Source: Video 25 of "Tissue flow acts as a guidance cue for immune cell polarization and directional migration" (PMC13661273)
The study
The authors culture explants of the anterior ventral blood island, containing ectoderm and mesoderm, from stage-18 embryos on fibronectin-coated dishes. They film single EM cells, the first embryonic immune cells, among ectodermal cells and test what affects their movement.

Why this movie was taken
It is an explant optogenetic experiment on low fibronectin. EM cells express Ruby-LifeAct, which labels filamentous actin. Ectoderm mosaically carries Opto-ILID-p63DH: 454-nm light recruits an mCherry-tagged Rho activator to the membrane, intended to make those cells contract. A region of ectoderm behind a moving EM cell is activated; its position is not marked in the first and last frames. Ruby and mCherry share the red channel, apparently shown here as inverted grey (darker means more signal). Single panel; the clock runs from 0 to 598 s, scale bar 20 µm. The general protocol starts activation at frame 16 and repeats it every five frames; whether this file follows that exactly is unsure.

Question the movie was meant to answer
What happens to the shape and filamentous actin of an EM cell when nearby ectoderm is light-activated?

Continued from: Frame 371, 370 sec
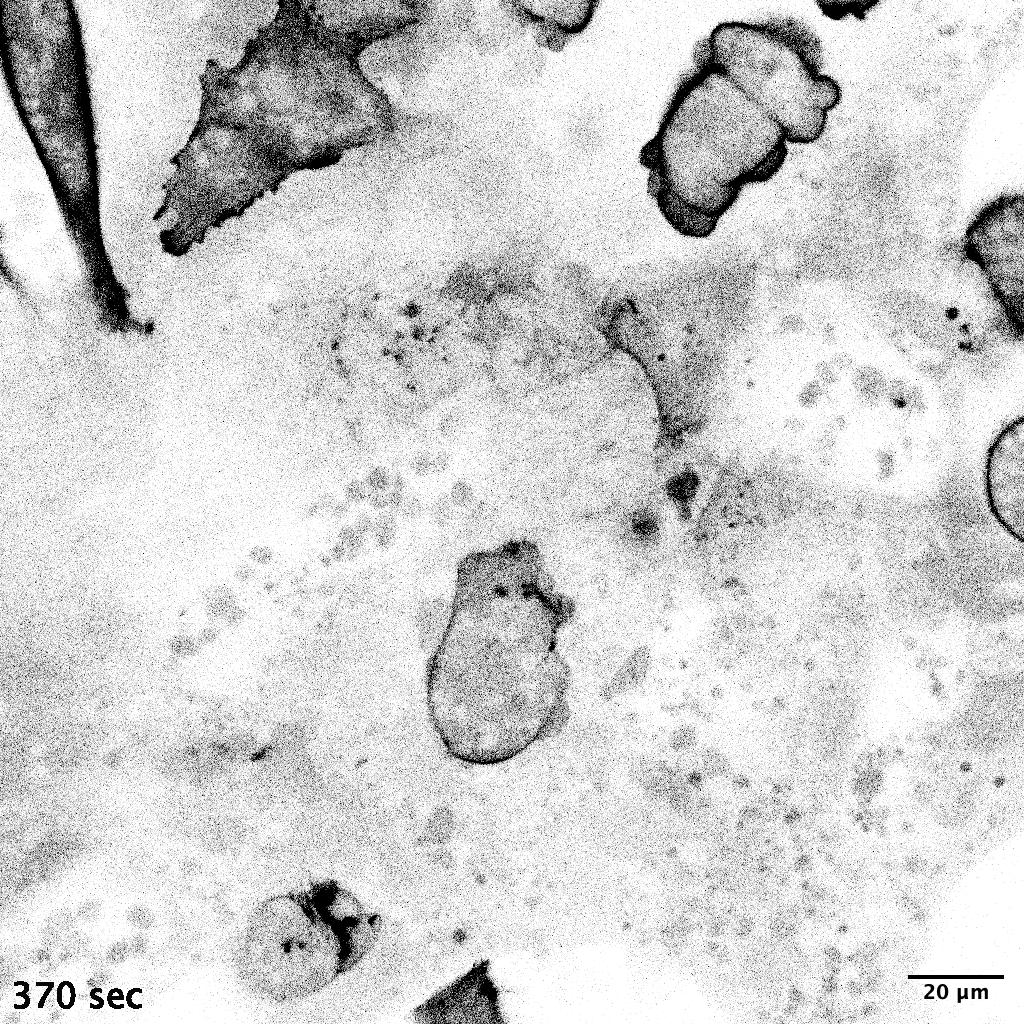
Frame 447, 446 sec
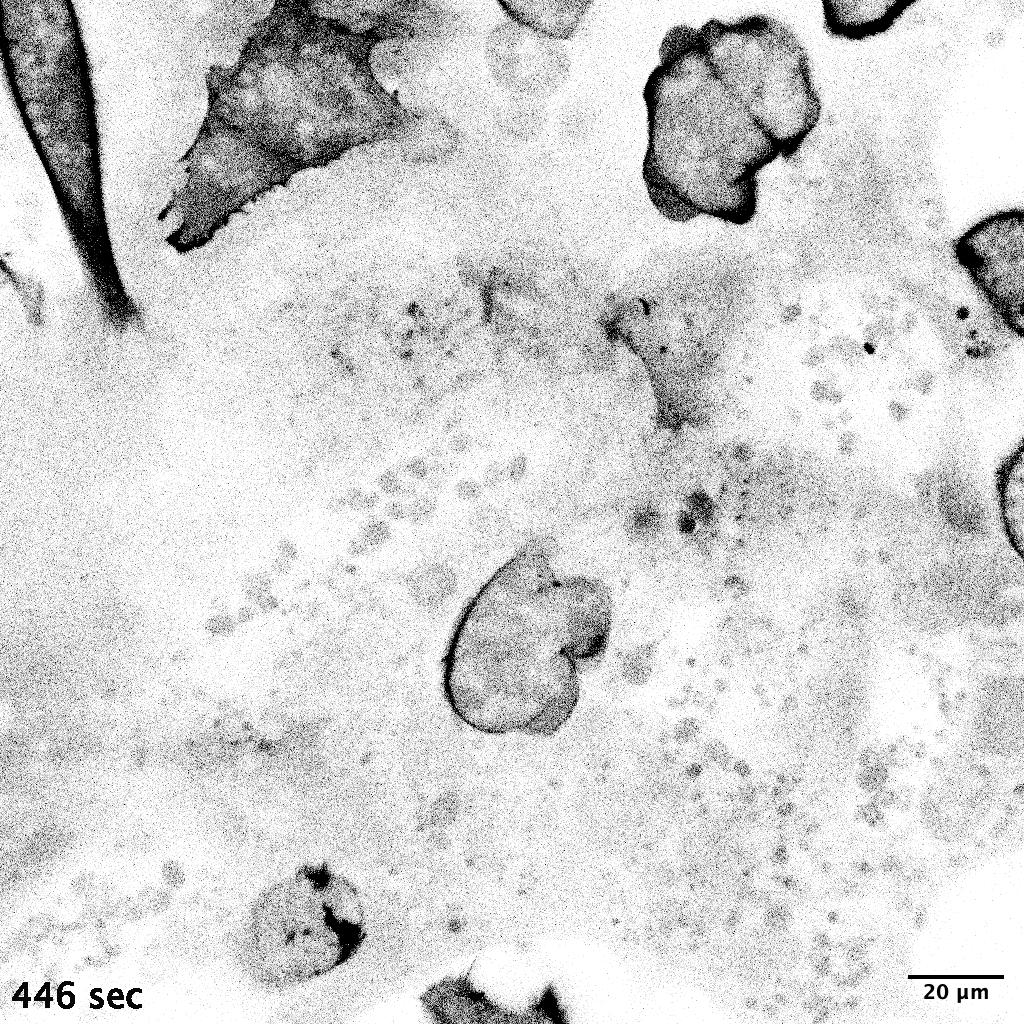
The EM cell's bleb-driven run stalls, and its protrusive activity turns sideways. The forward cap merges with the body by 395 s, erasing the neck and most of the old broken cortex, as expected once a bleb's new cortex becomes load-bearing. Its tip gains almost nothing over the interval while the rear advances about 5–6 µm, so the cell mostly catches up with its front.

A small flank nub, already present beside the neck at 370 s, enlarges from about 395 s, gains a dense F-actin rim by 421 s and reaches roughly 9 µm beyond the former flank by 446 s. A deep notch with an actin spot bounds it. F-actin also thickens along the opposite flank, where contraction probably drives cytoplasm toward the weaker side.

Ectodermal granules on that opposite side drift about 4 µm in the lobe's direction, whereas those ahead of the lobe move under 1 µm, so tissue pushing may help bias it. The ectoderm as a whole has nearly stopped converging, and its recruited signal is down to about a third of its peak, so the light-driven contraction has probably largely relaxed. The paired cells keep blebbing without sustained travel.

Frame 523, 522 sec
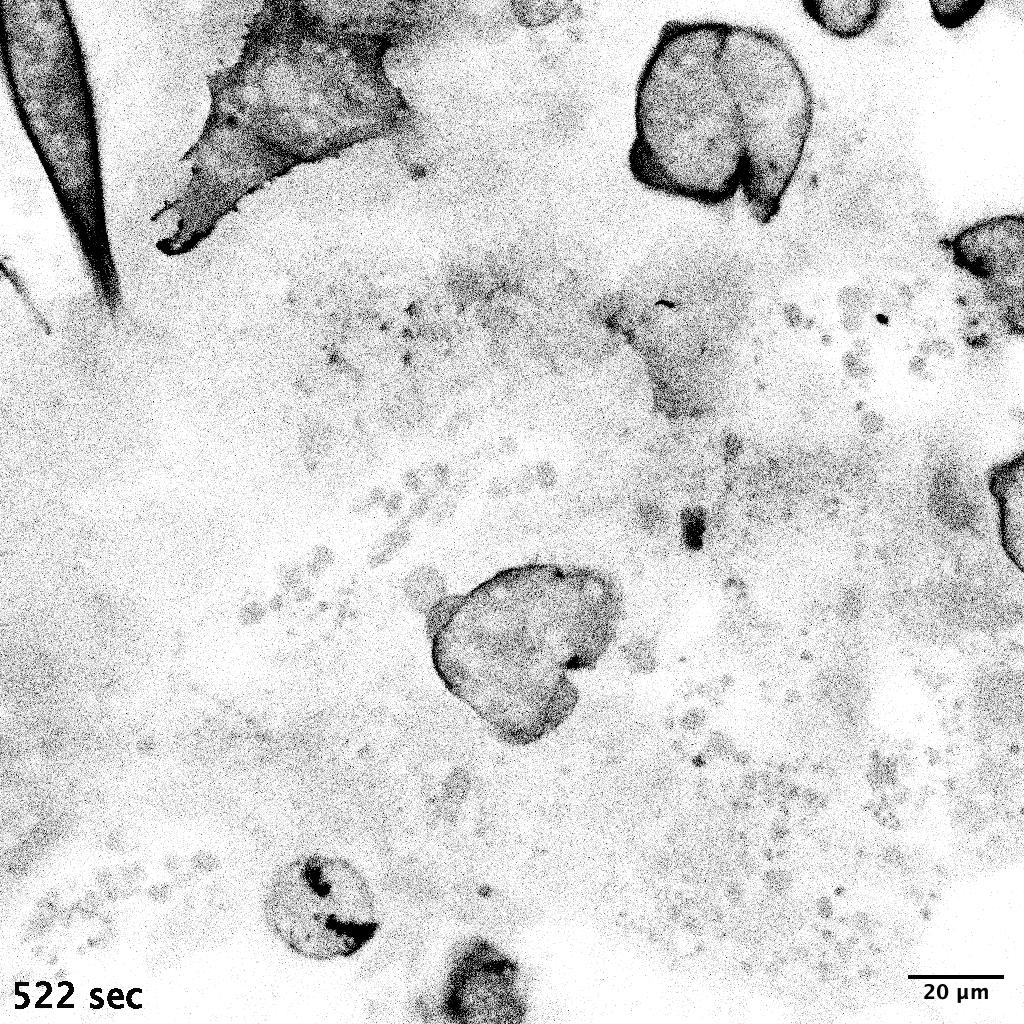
The EM cell does not turn its sideways lobe into a run; it absorbs the lobe into its body and returns to local blebbing. The lobe's outer edge gains only about 2 µm while the adjacent pointed end draws in about 4 µm, so their separate contours merge into one broad shoulder. The actin-rich notch beside them persists, shallowing around 497–509 s before deepening by 522 s, probably a site of repeated local contraction.

Small, weakly labelled bulges appear on the opposite flank already at about 454–462 s, outside a cortex still rich in F-actin; that cortex looks thinner from about 471 s, and bulges recur there and at the neighbouring ends. Pressure under a contractile cortex, or local membrane detachment, could thus start these blebs before the cortex visibly thins; myosin and pressure are not measured.

The cell's centre hardly moves, and granules around it drift only about 2 µm or less, so tissue pushing is a weak explanation for the bulges. The ectoderm no longer converges measurably around the target. One of the paired cells extends an actin-dense pointed tip by about 10 µm, while its partner continues to bleb.

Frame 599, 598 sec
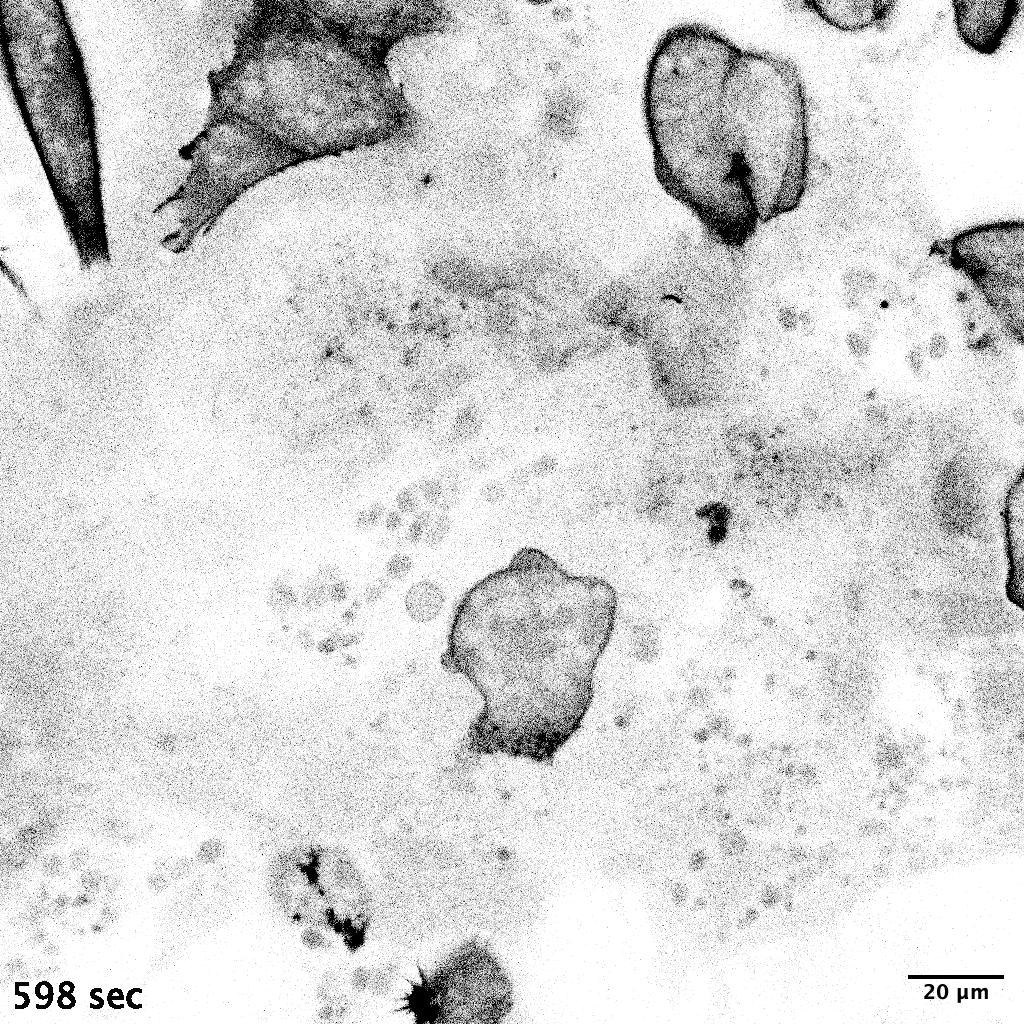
The EM cell rebuilds an actin-rich front, on the side away from the activated ectoderm as in its first advance. The notch opens into a smooth flank by 560 s, so the contraction there has ended or relaxed. The flank bulges persist until about 566 s, then mostly retract as that side draws in, probably squeezing cytoplasm into a pale rounded cap clear by 560 s. F-actin lines its tip from 573 s and by 598 s fills a broad, ragged edge, suggesting a bleb converted to actin-based protrusion.

The new front gains only about 4 µm while a small bleb protrudes at the opposite end, so the cell elongates with little net travel. In the paired cells, one pointed tip withdraws as an actin-dense end extends toward the activated region.

The ectoderm shows no further clear convergence and its recruited signal stays low, roughly 8 min after the last marked pulse. The front thus returns after the tissue has quietened. That order fits recovery from ectodermal contraction, but one cell without a matched unlit explant cannot prove the cause.

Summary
On sparse fibronectin, an embryonic myeloid (EM) cell probably switches between actin-filled protrusion and pressure-driven blebbing, because weak anchorage lets cortical contraction send cytoplasm to any weak spot. The followed cell extends an F-actin-rich front away from the light target until about 75 s, stalls during the last marked pulses, then withdraws the front from about 100 s. By 242 s it is a blunt polygon. Between 275 and 370 s it advances toward the activated ectoderm by blebs that gain cortical actin late. It stalls by 446 s with a sideways lobe, then rebuilds a ragged actin front facing away by 598 s.

The ectoderm responds first. Target circles mark light every 5 s from 15 to 100 s. Nearly still tissue starts converging on the target within seconds, at about 10% of area per minute at first, then 4–8% until about 260 s, fading to none by 350 s. The cell shifts about 30 µm overall and surrounding tissue about 15 µm, but during the reversal the cell outruns the tissue several-fold toward the target, so that move is largely its own.

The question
The movie answers this partly. During and after activation the EM cell stops extending, loses its front-led shape, rounds up, blebs and reverses. F-actin leaves the frontal lobe and appears mainly as a thin cortex, broken lines behind caps, and rims over rebuilt blebs. An actin-rich front returns by 598 s, after tissue convergence has ended, so the change is not permanent. Recruited puncta and sharpened borders, absent in the 15 s baseline, support membrane recruitment of the Rho activator, and converging flow supports contraction. Cause remains open: the cell had a bleb-like cap at 0 s, its front was growing before 15 s and kept growing for about a minute of illumination. Tension was not measured and there is no matched unlit explant. A companion movie labelled as control without optogenetic contraction shows an EM cell keeping its elongated shape for 144 s, but it is short and from a different preparation.

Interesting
First, the contraction outlasts the light. In HeLa cells iLID recruitment switches on with a half-time near 5 s and off near 20 s [PMC10393062]; here convergence runs on for minutes after the last marked pulse and the puncta fade over minutes. In fibroblast-like cells RhoA-driven flow reverses when activation stops [PMC5477492]; here it simply fades. I am fairly sure of the convergence, since it also starts with light in another activated explant of the series; focus and tilt could affect its size. Junction tracking, laser cuts and a myosin reporter, with light but no Opto-ILID-p63DH as control, would test it.

Second, blebs may seed actin-based fronts. Growing blebs first lack F-actin and then rebuild a cortex [PMC3989058]; the pale cap of 560 s goes further and becomes F-actin-rich with a ragged edge by 598 s. I am fairly sure of the sequence, unsure of the mechanism. A membrane marker with LifeAct, plus Arp2/3 or myosin inhibition, would test it.

Third, neighbours differ: the paired cells bleb without sustained travel, while a spread cell keeps a serrated actin edge. Local adhesion or cell identity could explain this; I am unsure which. Lineage labels, adhesion markers and graded fibronectin would separate them.

